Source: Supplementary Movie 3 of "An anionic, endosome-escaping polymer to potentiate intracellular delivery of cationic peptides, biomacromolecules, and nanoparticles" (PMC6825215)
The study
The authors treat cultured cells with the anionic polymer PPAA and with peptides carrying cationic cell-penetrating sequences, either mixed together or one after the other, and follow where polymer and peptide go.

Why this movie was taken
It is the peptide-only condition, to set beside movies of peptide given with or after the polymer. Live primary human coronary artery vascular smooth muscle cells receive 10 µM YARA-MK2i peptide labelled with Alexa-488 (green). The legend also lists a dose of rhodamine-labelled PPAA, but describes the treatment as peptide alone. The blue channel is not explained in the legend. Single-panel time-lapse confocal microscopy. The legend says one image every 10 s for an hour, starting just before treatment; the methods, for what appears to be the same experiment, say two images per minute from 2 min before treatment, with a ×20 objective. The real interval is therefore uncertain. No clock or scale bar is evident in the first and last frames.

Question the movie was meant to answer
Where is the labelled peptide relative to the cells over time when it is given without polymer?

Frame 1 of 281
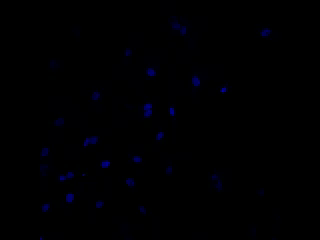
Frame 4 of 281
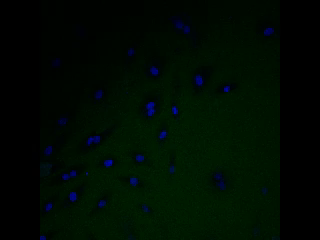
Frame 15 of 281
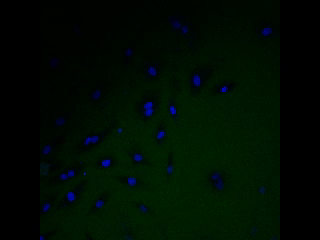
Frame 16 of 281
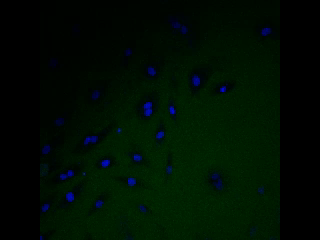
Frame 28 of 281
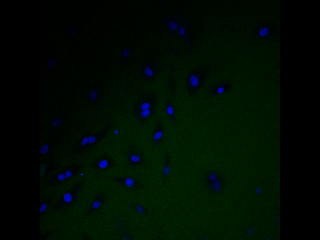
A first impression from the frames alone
Paired nuclei move apart and taper toward each other, apparently joined by a faint strand. The two nuclei start side by side. From about frame 105 they form a bow-tie with drawn-out facing ends and a faint nuclear-channel strand between them, and they stay apart to the end. Interphase nuclei in a binucleate cell usually stay rounded. Facing points with a strand suggest a chromatin bridge, late daughter separation, or two nuclei of one cell pulled in opposite directions. The separation and tapering are visible. A DNA bridge is a guess, because the pair is dim and perhaps out of focus.

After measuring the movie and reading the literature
Two neighbouring nuclei move apart, facing ends narrow
In one of five close pairs of nuclei in a muscle-cell culture, the two nuclei move about 12-15 micrometres apart and their facing ends narrow, but the movie is too coarse to show whether a thread joins them.

The finding concerns two dim nuclei in a culture of vascular smooth muscle cells given peptide without polymer. The first reader saw them part, taper toward each other and stay joined by a strand. The decisive tests, a membrane label, a z-stack and a bridge marker, cannot be run on this file.

The parting is real in this one pair of five measured. Fitted spacing rises from 9.4 to 14.4 px, smoothly and from the first frames, slowing after about frame 165. Brightness peaks give a slightly smaller change, 8.1 to 13.0 px. At about 3.0 µm per pixel, from the matching field in Supplementary Figure 15, this is 12-15 µm. The other four pairs do not part in this way.

The facing ends narrow, to about 4.6 and 2.6 px, while outer ends stay near 6.4 and 4.5. Both nuclei also become more elongated. Round synthetic nuclei did not produce this under a similar compression, but the tips are at the limit of the pixels.

The strand is not established. The gap holds 23-33 grey levels throughout and is bright for its spacing among 54 candidate pairs. Yet nearby cytoplasm holds 14-18, and synthetic nuclei with haze but no strand give 24 against 30 measured. Adding a strand barely changed the synthetic result, so this test can neither show nor exclude one.

I infer two neighbouring or sister cells moving apart, about 60%. Nuclear movement of this size is ordinary here, with a median of 3.6 px and a maximum of 16.8, and a close pair parts in Movie 1. A supposed case in Movie 2 proved to be a wrong link. Haze trails from the two nuclei in different directions. Bridged nuclei are reported to elongate parallel to the bridge (PMC12528419); the left nucleus lies well off that axis, but the right lies 12-34 degrees from it, so this evidence is mixed. A binucleate cell (20%) and a DNA bridge (12%) remain possible.

The paper does not mention the pair. Supplementary Figure 15 shows this field but crops the pair out. Its 15 and 30 minute panels match movie frames 184 and 49, so they appear out of order, and real timing is uncertain.

Neighbouring or sister cells moving apart is ordinary, and bridged nuclei are already described with proper markers. One dim, poorly resolved pair adds little.

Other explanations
(1) Two nuclei of one binucleate cell moving apart, about 20%. For: tight pairs are common in the field; faint haze arcs above the gap. Against: the other four pairs keep, lose or barely gain spacing; haze tails diverge. Untested, no membrane marker.
(2) DNA bridge or late sister separation with a DNA link, about 12%. For: narrowing facing tips, rising aspect ratios, right nucleus roughly along the axis, gap about 20 grey levels above its flanks. Against: no mitosis seen, strand not brighter than haze plus blur, left nucleus off axis. Not excluded: a thin strand would be nearly invisible here.
(3) Blur, overlap or compression making the whole appearance, about 8%; likely for much of the strand, unlikely for the separation, which is monotonic and absent in four neighbouring pairs.
(4) Focus or tilt change: included in (3); the pair brightens along with the field, so no specific support.

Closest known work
PMC12528419 (opened, passages) is the nearest: human cells with chromatin bridges have nuclei elongated parallel to the bridge, and bridges last through live imaging of up to 120 min. Same: paired nuclei, apparent link, elongation. Differs: there the bridge is resolved with DNA, LAP2b and actin markers; here no resolved strand, and only one of two nuclei is roughly aligned.
PMC10509460 (opened, passages): SiR-Hoechst plus light causes anaphase bridges. Differs: no anaphase here, and the dye is not named for the movie.
PMC8160109, PMC12940321 (abstracts only): bridge and abscission reviews. PMC11090133 (abstract only): binucleate hepatocytes by cytokinetic regression.
Left as new: nothing demonstrated. One narrow search found no paper on separating nuclei in binucleate vascular smooth muscle.

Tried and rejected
Straight-line valley as bridge measure: misses off-axis signal, replaced by a ridge minimum. Green shadow to decide one cell or two: peptide is dim in this corner and colour coding interferes, undecided. Automatic pair search across movies: many false candidates and wrong links, including one in Movie 2 shown wrong by eye; used only as background. Figure panels as a clock: order inconsistent, rejected. JPEG proxy: not the movie's own codec, and it did not separate strand from no strand, so it cannot disprove a strand.

